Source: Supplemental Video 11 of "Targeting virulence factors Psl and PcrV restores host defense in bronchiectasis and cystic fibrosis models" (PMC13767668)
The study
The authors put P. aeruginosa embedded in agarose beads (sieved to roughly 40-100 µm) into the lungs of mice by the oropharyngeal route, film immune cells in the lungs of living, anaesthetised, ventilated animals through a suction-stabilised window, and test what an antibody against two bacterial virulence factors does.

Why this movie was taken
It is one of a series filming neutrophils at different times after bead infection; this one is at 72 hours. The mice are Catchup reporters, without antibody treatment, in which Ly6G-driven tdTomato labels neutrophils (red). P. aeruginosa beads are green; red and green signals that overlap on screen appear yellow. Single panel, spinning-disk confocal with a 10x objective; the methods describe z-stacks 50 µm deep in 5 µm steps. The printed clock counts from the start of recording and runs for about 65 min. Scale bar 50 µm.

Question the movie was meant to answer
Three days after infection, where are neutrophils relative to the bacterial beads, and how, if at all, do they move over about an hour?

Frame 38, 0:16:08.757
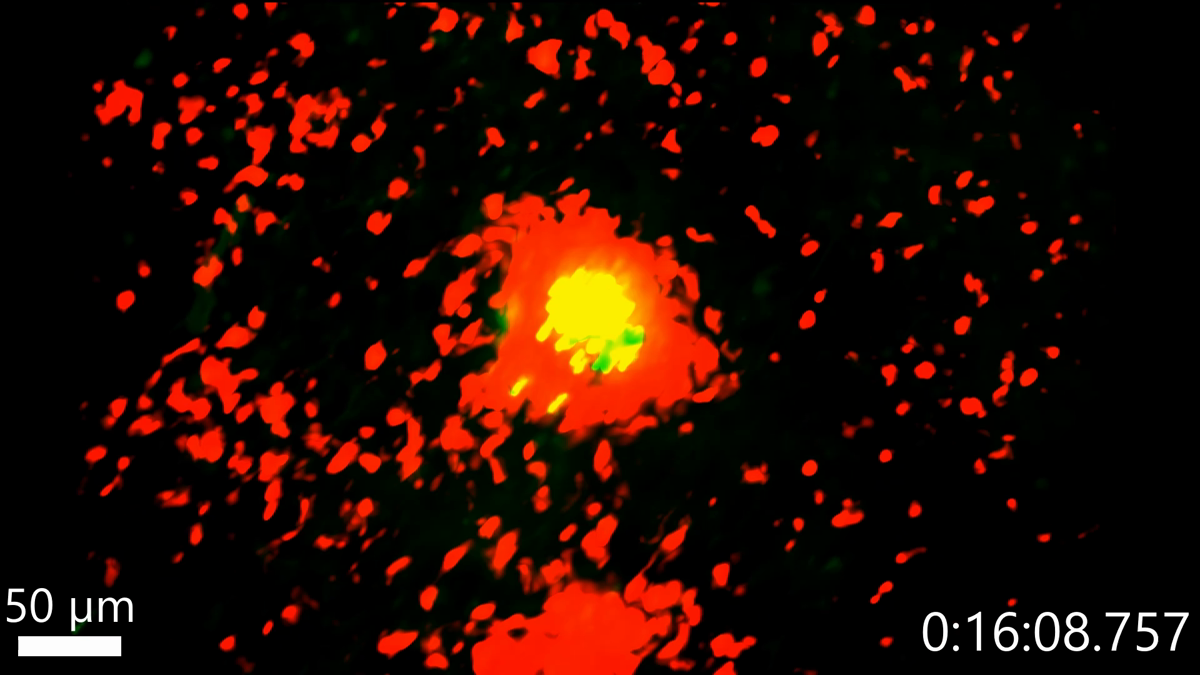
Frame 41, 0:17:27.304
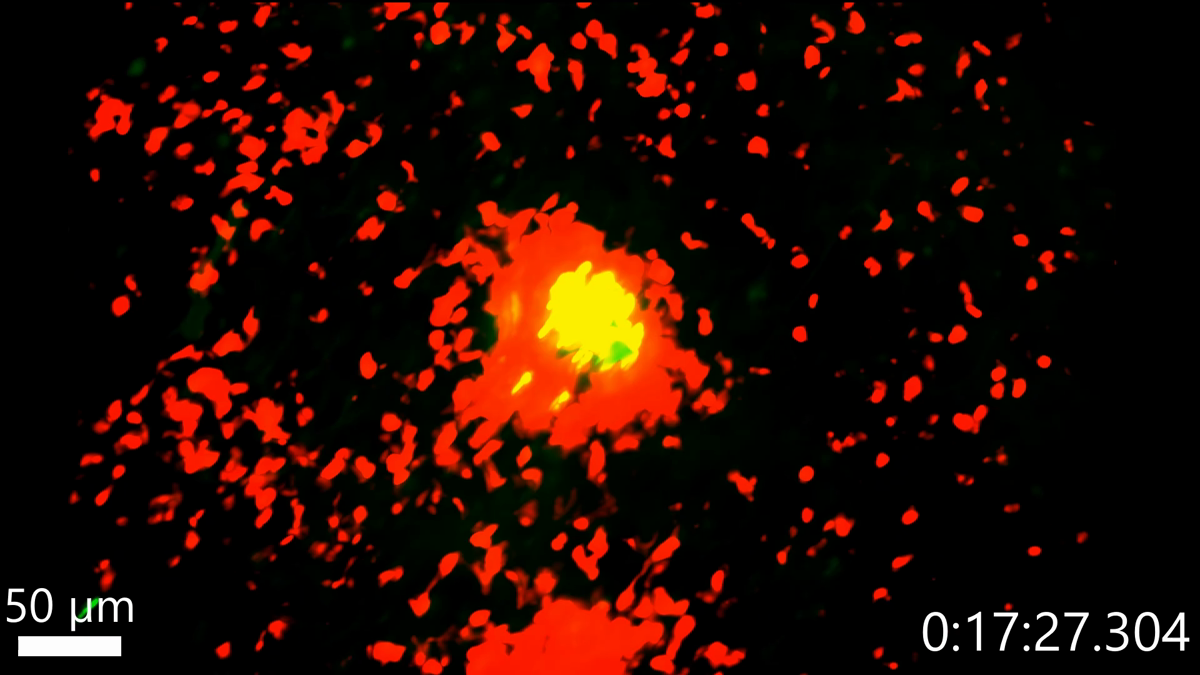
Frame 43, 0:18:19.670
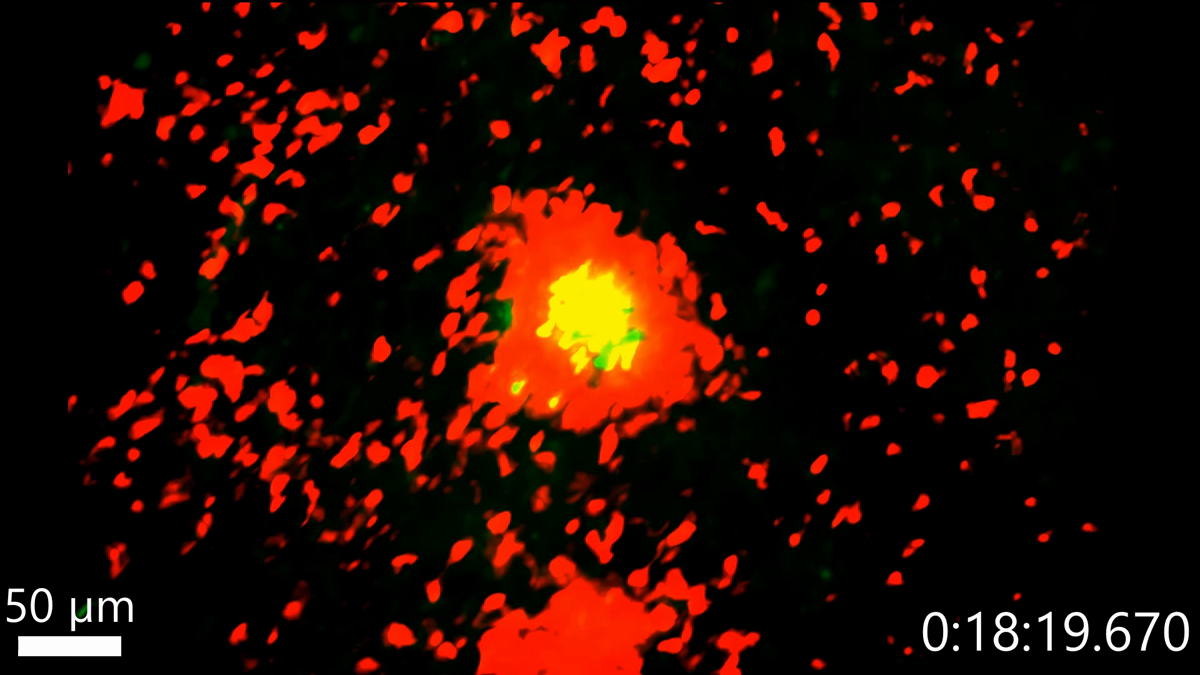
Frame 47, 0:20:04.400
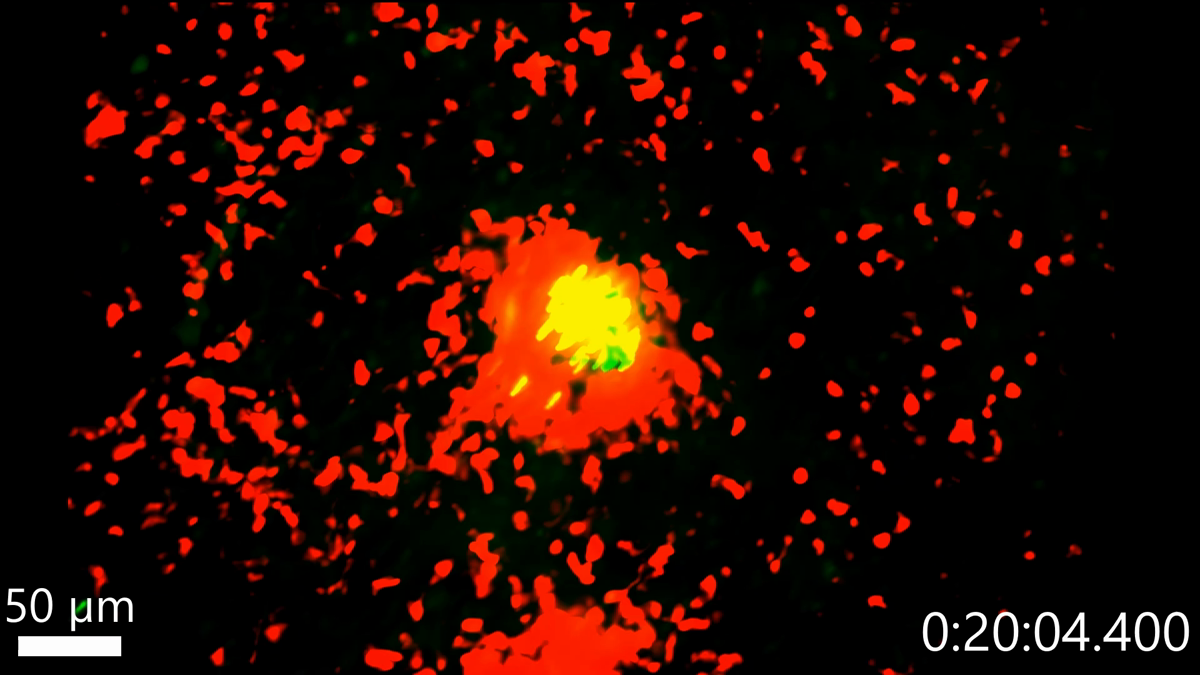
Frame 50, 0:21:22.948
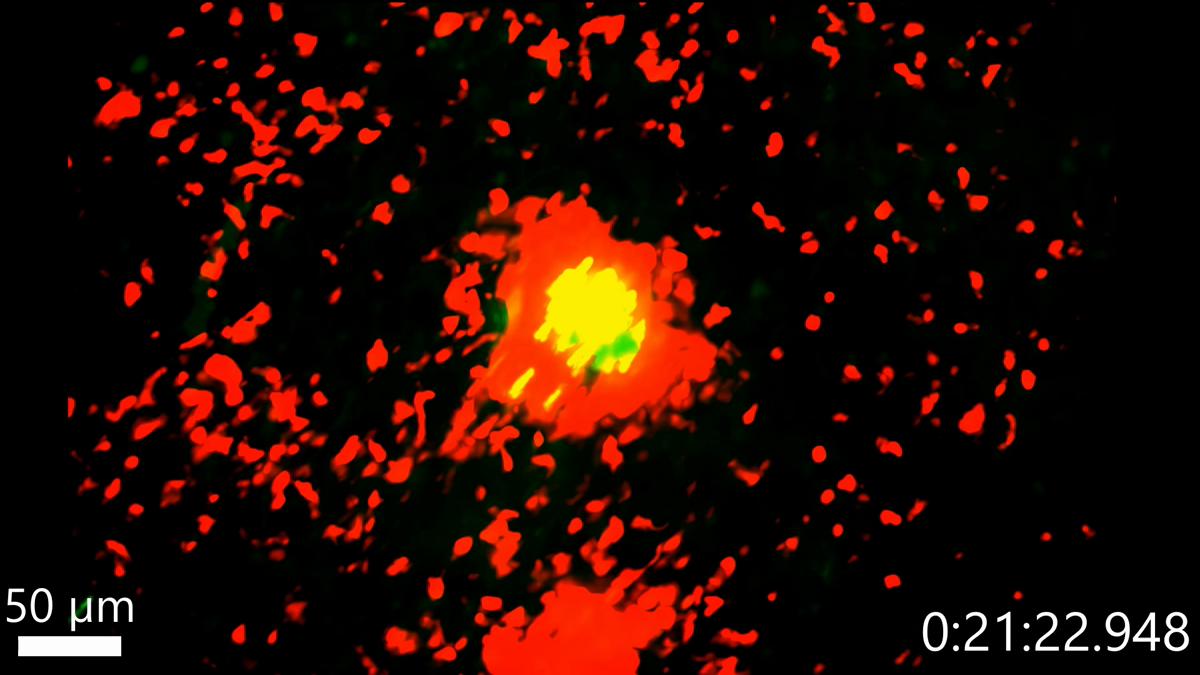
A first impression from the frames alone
Neutrophil cover opens from one edge of the core and spreads along a single flank. Bacteria without tdTomato overlap go from small, shifting spots in the first 13 min to a lasting patch. The patch extends along the core's lower edge and then its sparser flank, reaching about a quarter of the core by the end, while the opposite side stays covered. The trend holds between views with the lung in a similar position and while the core keeps its size, so channel mismatch alone is a weak explanation. Outward spread from one starting gap would fit local neutrophil death (P. aeruginosa has leukotoxic virulence factors), departure, or a cluster peeling open without replacement. Slow tilt or depth drift remains the main rival. The images do not show bacterial escape.

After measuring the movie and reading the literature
Neutrophil cover over lung bacteria thins within an hour
In this one film of a three-day-old lung infection, about a fifth to a quarter of one bacterial clump that was completely overlaid by neutrophil signal becomes visible over an hour, mainly on one side, while neutrophil signal also shrinks across the rest of the field.

What could not be tested comes first: there are no z-stacks, no unclipped red, no cell-death marker and no second 72 h neutrophil film. This is one core in one movie, so the cause is open.

Three days after bead infection, a P. aeruginosa microcolony about 50 um across begins the film completely overlaid by neutrophil signal. Over 65 minutes part of it becomes visible. Registered on the bacteria, none of the core is mostly uncovered in frames 1-31, 7% is in frames 61-90, and 22% in the last 20 frames. The main patch begins at lower right, where a pinhole existed in frame 1. The lower sector ends 60% open and the upper and left sectors under 10%. Both breathing positions show it, and the bacterial outline returns to near its starting form. The observation is real, with one correction: separate foci also open at upper right, centre and lower left, so it is not a single front.

A local breach is the weaker reading. Red area falls in all five regions measured, by 63% in the left field and about 40% at top and right, against 23% over the core. On the left, object number is roughly unchanged while large clumps shrink. A second neutrophil mass with no visible bacteria fissures in the same hour, though it loses only 17%. I read the opening as part of field-wide thinning, seen first where cover was thinnest; that last step is inference.

Bleaching remains a serious rival. Green background falls threefold, isolated cells dim after about frame 105, and both usable long stationary tracks dim. Against it, inferred amplitude of isolated cells had not fallen by frame 105, when about 15% of the core was open. But the within-track estimate shows an implausible brightening mid-movie and its whole-movie interval allows a fade near 45%, so this test does not exclude bleaching. Tilt is less likely but not excluded.

Repeats: 0 of 4 other movies convincingly repeat it. At 3-6 h cover forms over a green core, at 24 h it is complete, one day-7 film is flat and the other rises but is confounded by green overlays and antibody.

The paper says neutrophils colocalise with beads on day 3 and not by day 7, with lung neutrophils falling from 10 million at 24 h to 2 million and then 200,000. Figure 5D could not be opened. What is left as new is only the timescale at one core. It is not evidence of bacterial escape or toxin-driven killing.

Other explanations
1. Bleaching with a clipped display revealing the thinnest spot (about 30%). For: green background falls from 4.1 to 1.4; isolated-cell amplitude inferred from edges ends lower (652 to about 555); their area above 230 falls from 78 to 60 px; within-track slope is -1.38 per 100 frames after frame 100 (CI -2.09 to -0.67); both long stationary tracks that were not the scale bar dimmed (2 of 2). Cells parked on the core may bleach more than passing ones. Against: inferred amplitude was not lower by frame 105 (772 against 652), when about 15% was open, and within-track slope to frame 105 is +0.63 (CI 0.00 to 1.28). This evidence is weak: the estimator recovers synthetic fades, but on real cells it gives +1.37 per 100 frames in the middle third, an implausible brightening, so it is noisy or biased, and the whole-movie CI (-0.42 to 0.56) allows a fade of roughly 45%.
2. Local death or departure caused by this microcolony (about 12%). For: one-sided, lasting, and a dark gap opens beside the core. Against: losses are larger far away; no death marker.
3. Tilt or depth drift (about 7%). For: no z data. Against: bacterial pattern returns to Dice 0.92 and both breathing positions agree; but Dice dips to 0.85 at frame 130.
4. Loss of GFP spill into red (about 1%). Green stays at display maximum in the patch; S9 starts green without red.

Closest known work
Nearest: PMC13767668 (source paper, opened). Same model and movie; cover at 24 h and day 3, dissociation by day 7. Left as new: only the change within one hour at one core.
PMC8648768 (opened): commentary on Kienle 2021; swarming neutrophils arrest, form stable clusters that contain bacteria, then die in place and are cleared. Differs: no loss of cover over live bacteria shown.
PMC10777075 (passages opened): late swarming on a chip; says cells in dense clusters usually cannot be resolved in vivo, which applies here. Differs: in vitro, heat-killed S. aureus particles.
PMC5700069 (passages opened): neutrophils reduce P. aeruginosa biofilm in vitro with anti-Psl, not with control IgG. Differs: measures bacteria, not cover.
PMC7372224 and PMC8298094: search listing only, not opened.

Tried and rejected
GFP spill-over: rejected, green stays at display maximum in the patch. Breathing position: rejected as the cause, both positions show the trend. Bleaching: not rejected; the isolated-cell test argues against it early but is too noisy to settle it. Outward streaming: no significant net radial drift near the core (+0.06 +- 0.08, then -0.11 +- 0.09 um/min), but linking over about 1-min gaps is crude and biased to slow cells. Long stationary tracks: 4 found, 2 of them the scale bar; the other 2 dimmed, too few to use either way. S12 as a repeat: rejected because of overlays and added green antibody.

